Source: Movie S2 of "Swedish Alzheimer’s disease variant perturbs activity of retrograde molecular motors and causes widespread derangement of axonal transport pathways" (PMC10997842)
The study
The authors film fluorescently tagged amyloid precursor protein (APP) and other cargoes in human neurons, and compare normal APP with variants that cause familial Alzheimer's disease.

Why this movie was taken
It belongs to a set of three (S1–S3) comparing GFP-tagged normal APP, the Swedish variant and the London variant. From the order in the text, this one is probably the Swedish variant, but no label confirms it. Neurons differentiated from human neural stem cells for 38 days were transfected, and distal projections were filmed live by confocal microscopy 2 days later. The signal is APP-GFP, apparently in false colour (blue dim, green to yellow bright; colour scale not stated). Single panel. The methods give 2 frames/s for 30 s or 4 frames/s for 60 s; about 240 distinct frames fits the latter, with frames repeated in the file. The white scale bar's length is not stated, nor which end is nearer the cell body.

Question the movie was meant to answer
How do APP-GFP particles move along the projection, in which directions, and do they pause or reverse?

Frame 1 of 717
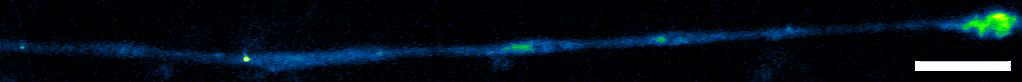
A single thin projection of a human neuron is carrying APP-GFP, and this frame gives its starting distribution. APP is a single-pass membrane protein made in the cell body and sorted through the Golgi into vesicles. In axons generally, kinesin-1 pulls these vesicles outward along microtubules and dynein returns cargo, including endosomes and lysosomes; opposing motors on one cargo can produce pauses and reversals. The movie probes how that balance plays out here, probably for the Swedish variant, which is known to be cut more readily by β-secretase. If the GFP is on the cytoplasmic tail, as is common, it would also follow the membrane-bound fragments left by cleavage.

APP-GFP is unevenly distributed: a dim haze fills the shaft, probably small unresolved carriers plus membrane protein, while one compact, intense punctum and a few fainter ones look like individual carriers or clusters. Elongated accumulations occupy slight widenings of the shaft. The largest store sits in a swelling at one end of the filmed stretch, where irregular bright patches suggest many crowded compartments. This could be a varicosity, growth cone, branch point or overexpression-driven jam. One frame cannot separate moving from parked cargo, and outward is not yet distinguishable from inward.

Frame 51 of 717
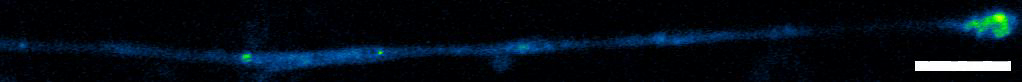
The visible APP-GFP cargo is parked over this stretch, roughly 4 s if the film ran at 4 frames/s. The intense punctum, the fainter ones and the elongated accumulations all hold their positions. APP-EGFP carriers in rat cortical axons run at about 1–9 µm/s outward and 1–5 µm/s inward (PMC3889811), so a freely running vesicle would have crossed several micrometres. These carriers are therefore probably tethered, held by balanced motors or docked as stationary endosomes or lysosomes.

Late in the interval, the faint punctum at the tapering end of the widened shaft becomes much brighter without moving, while the main punctum becomes dimmer and broader. These changes do not look like cargo joining one and leaving the other. Over the same fraction of a second the whole widened segment gains signal, whereas the elongated stores, the thin shaft and the swelling lose it, so the projection has most likely tilted in focus. The tapering-end punctum then lies at a slightly different depth from the main one. No run or reversal appears, and the swelling keeps its store.

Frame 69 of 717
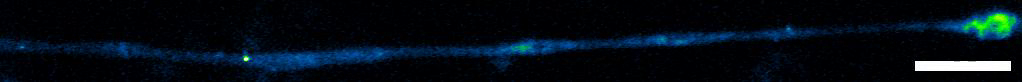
APP-GFP carriers are still parked, and the changes seen a moment ago reverse together over roughly 1.5 s (at 4 frames/s). The punctum at the tapering end of the widened shaft fades back to about its starting brightness at the same spot, just as the main punctum becomes compact and intense again in its own place. The elongated stores, the thin shaft and the swelling recover over the same few moments. Such a simultaneous return along the whole projection means that focus was restored; it does not mean that a motor pulled one carrier away while others were delivered.

The tapering-end carrier is therefore best read as a stationary, weakly labelled compartment that is hard to see when it lies slightly out of focus. The main punctum remains a single tethered organelle or tight cluster. Inside the swelling, the APP-rich patches return to the layout they had at the start, a cap, an arm toward the shaft and a dimmer core, so its compartments show no real rearrangement here.

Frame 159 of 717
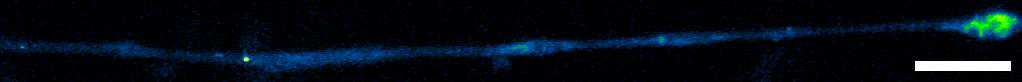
APP-GFP cargo in this stretch remains parked over roughly 7.5 s more (at 4 frames/s). The main punctum keeps its position and compact shape, and the faint puncta beside it and farther along the shaft also stay put. Such long holds go beyond a brief pause between motor steps and favour anchoring or docked organelles, though balanced motors remain possible.

The elongated store nearer the swelling holds a compact punctum and a broader neighbour on its swelling side. They keep nearly the same brightness relative to the surrounding shaft throughout, so I see no merging or dispersal. The punctum at the tapering end of the widened shaft stays at its spot, barely above the haze, so it comes and goes to the eye.

Inside the swelling, the cap, the arm toward the shaft and the dim core keep the same layout, which suggests that its compartments are held or packed in place, with no visible export. Transport by carriers much fainter than the haze could still be missed.

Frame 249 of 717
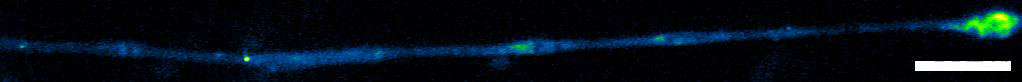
APP-GFP cargo stays parked for another 7.5 s or so, bringing the hold to about 20 s (at 4 frames/s) with no resolvable run or reversal. The main punctum remains fixed, as do the fainter ones along the shaft, so stable anchoring or docking looks increasingly likely, although balanced motors are still possible. The faint punctum at the tapering end of the widened shaft stays close to the detection limit at one spot, as expected of a stationary carrier.

In the swelling, APP-rich compartments keep a bright cap, a dimmer core and an arm toward the shaft, and this layout is stable. The dim core may hold an organelle poor in APP.

In the last half second the swelling brightens by about a fifth, but so do the plain shaft, the widened segment, the elongated stores and even the dim core, by nearly the same factor. No cargo could reach all these places at once, so this is a change in illumination or focus. It does not report delivery.

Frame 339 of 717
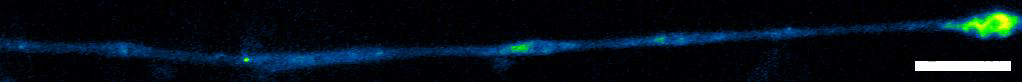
APP-GFP carriers along the shaft stay parked for another 7.5 s or so, so the hold now approaches 28 s (at 4 frames/s) with no clear run or reversal. The main punctum keeps its position, dimming only at the end, and the elongated stores stay in their slight widenings.

A faint APP-rich patch in the widened shaft becomes easier to see midway and then fades, but the rest of that segment and the plain shaft beyond it rise and fall with it. The patch keeps nearly the same strength relative to its surroundings, so it is probably a resident compartment and I see no sign of carriers gathering.

In the last second or so, the main punctum, the widened shaft and the neighbouring plain shaft all dim by roughly a tenth, while the thin shaft near the swelling and the swelling itself do not. This fits a tilt in focus better than cargo moving between them. The swelling's bright cap extends as a crescent around the dim core, but this is the same layout as before seen at higher brightness, with no carrier arriving and no clear repacking.

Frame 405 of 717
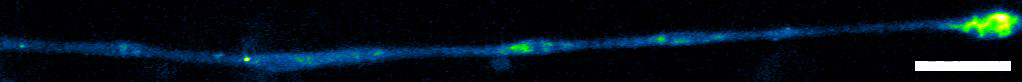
APP-GFP carriers remain parked for about another 5.5 s, taking the hold to roughly 34 s (at 4 frames/s) with no resolvable run or reversal. The main punctum regains its brightness at once without moving, and the widened shaft and plain shaft around it recover in the same moment while the swelling end loses a little. The earlier dimming was therefore a tilt in focus and did not mark cargo leaving. A tethered or docked organelle still fits best.

The APP-rich patch in the widened shaft stays in the same place and keeps a steady strength relative to the plain shaft, even though single views make it seem to fade and return. It is probably a weakly labelled, stationary compartment. In the elongated store nearer the swelling, the compact punctum and its broader neighbour both persist with a fixed gap between them.

In the swelling, the bright cap, the dim core and the arm toward the shaft all persist with little change in layout, and no compartment is seen entering or leaving. Its contents look held in place.

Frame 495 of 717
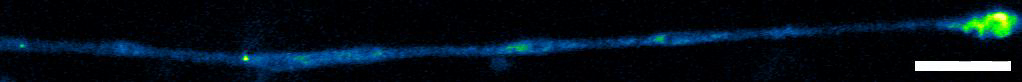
APP-GFP carriers stay parked for another 7.5 s or so, taking the hold to about 41 s (at 4 frames/s). The main punctum and the faint one farthest from the swelling keep their positions, so anchoring or docking remains the simplest reading, with balanced motors still possible.

A tiny punctum flashes early in the widened shaft, between the main punctum and the tapering end. It sits on a weak patch that is present at that spot both before and after, so it is a momentary brightening of a resident compartment. It is not a carrier on the move. The tapering-end punctum also fluctuates in place, and no track joins the two.

The elongated store between the widened shaft and the next store fades slowly, by roughly a tenth, while keeping its outline. The swelling loses a similar fraction, so bleaching or slight defocus explains this better than clustered compartments loosening. In the swelling, the cap, dim core and arm keep their places, suggesting a lasting APP-poor region, without visible delivery or export.

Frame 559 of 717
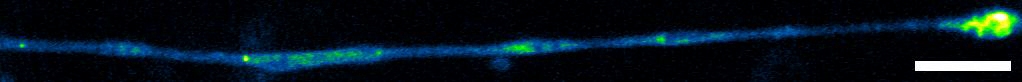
APP-GFP carriers stay parked over this interval of roughly 5 s (at 4 frames/s), taking the hold to about 46 s, while the whole projection brightens in two abrupt jumps. The first comes early, near 42 s, and the second at the very end. Each raises the widened shaft, the plain shaft, both elongated stores and the swelling together, by roughly 12–25%. A simultaneous rise along the entire stretch is a change in illumination or focus, because no transport process could load all these sites at once.

The widened shaft looks newly filled with patchy APP signal because its dim compartments now rise into view, but relative to the plain shaft beside it the segment has barely changed. Its patches, including the faint one beside the main punctum, sit where they were before. They could be weakly labelled tubules or vesicles, perhaps endosomal or ER membrane. The main punctum gives no sign of shedding carriers, and the elongated stores stay in place. This supports static membrane in the shaft, with no wave of arriving cargo.

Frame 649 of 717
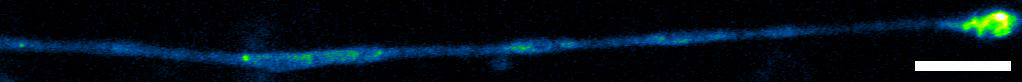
APP-GFP carriers remain parked for another 7.5 s or so, bringing the hold to about 54 s (at 4 frames/s) with no resolvable run or reversal. The punctum at the tapering end of the widened shaft stays visible almost continuously at its usual spot, which strengthens the case for a stationary carrier.

Signal now falls everywhere. The haze in the widened and plain shaft and the swelling lose about a tenth, while the main punctum, both elongated stores and the farthest punctum lose roughly a fifth to a third. The main punctum also looks less compact than at the start. Bleaching plus a slow drift out of focus would dim small, sharp objects more than broad ones. Some dispersal of their cargo cannot be excluded, but no displaced punctum appears.

The patchy signal in the widened shaft keeps its arrangement as it fades, which supports resident membrane compartments, probably endosomal or ER, over a passing group of carriers. The faint round body beside the shaft keeps its place and gains no puncta; it may be a small side protrusion. The swelling retains its cap, dim core and arm.

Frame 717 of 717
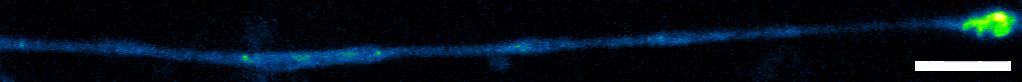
APP-GFP carriers finish the film where they began, so the hold spans almost the full minute (at 4 frames/s) with no run or reversal I can resolve. Every traced punctum and store stays within a small fraction of the shaft's width of its starting point along the projection. The main punctum dims steadily through this interval, by about a fifth, broadening slightly without leaving a displaced partner. The farthest punctum and the stores fade too, while the tapering-end punctum weakens and then recovers in place. Bleaching with slow defocus explains this better than departure.

In the swelling, the cap gradually loses its peak and the dim core stands out less, but the overall layout persists. Slight local remodelling, bleaching or tilt could all contribute; no export is visible.

This stretch is therefore dominated by APP compartments that do not move. They may be anchored or docked; balanced motors are possible, but it would be surprising for every cargo to be balanced for a minute, and the projection as a whole may have stopped transporting. Faint or fast carriers could escape detection, and one projection of unconfirmed variant cannot show whether a mutation causes the stasis.

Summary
APP is a membrane protein that travels in vesicles. In axons generally, kinesin-1 drives them outward and dynein returns cargo such as endosomes and lysosomes, so position over time reflects motor activity and anchoring. Here, all resolvable APP-GFP stays parked for about 60 s (assuming 4 frames/s). The brightest punctum never leaves its place. It dims and broadens for about a second near 4–5 s, when the whole projection shifts focus, dims briefly near 28 s in a similar tilt, and fades steadily from about 46 s to the end. A fainter punctum at the tapering end of the widened shaft stays at one spot and is easiest to see during the early focus shift and after about 42 s.

The whole projection brightens in jumps near 20, 42 and 46 s, with shaft, stores and swelling rising together, then fades. The patchy signal that becomes obvious in the widened shaft is mostly resident membrane lifted into view by these jumps. The swelling keeps the largest store in a stable layout of cap, arm and dim core, without visible import or export. Anchoring or docking is the simplest explanation for each carrier; balanced motors, or a projection that has stopped transporting altogether, remain possible.

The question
For this projection, the resolvable APP-GFP particles do not travel. The main punctum holds the same place in frames 1, 159, 339, 559 and 717, and the tapering-end punctum keeps one spot. I found no run in either direction and no reversal. "Pause" is therefore too strong, because no movement precedes or follows the holds. The companion films S1 and S3, traced in the same way, show many runs in both directions, with pauses and reversals, so the method would have revealed comparable traffic here. Carriers much fainter than the shaft haze could still be missed. Even a run could not be called anterograde or retrograde, because the cell-body end is unknown. One projection of unconfirmed variant cannot reveal a mutation effect.

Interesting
1. Two parked puncta sit at opposite ends of the same widened segment. Changes in shaft calibre may mark docking sites or altered microtubules. The positions are clear, but the link is a guess from one segment. Many projections could be mapped with labelled microtubules, actin and lysosomes.

2. Stillness extends to everything that can be resolved: puncta, stores, patches in the haze and the swelling. In the companion films, parked puncta share the shaft with moving ones. Here the absence of any mover suggests either that cargo is anchored throughout or that this beaded projection is stressed or stalled. I am confident of the stillness and unsure of the cause. Filming mitochondria or lysosomes in the same projection, with a viability marker, would separate a defect specific to APP from a general arrest.

3. APP-rich compartments in the swelling surround a dim core in the same arrangement for most of the film. This could be an APP-poor organelle, such as a mitochondrion or large vacuole, or simply uneven packing. The core is persistent, but its identity is unknown. Mitochondrial and lysosomal markers or correlative electron microscopy could identify it; lower expression would test for an overexpression jam.

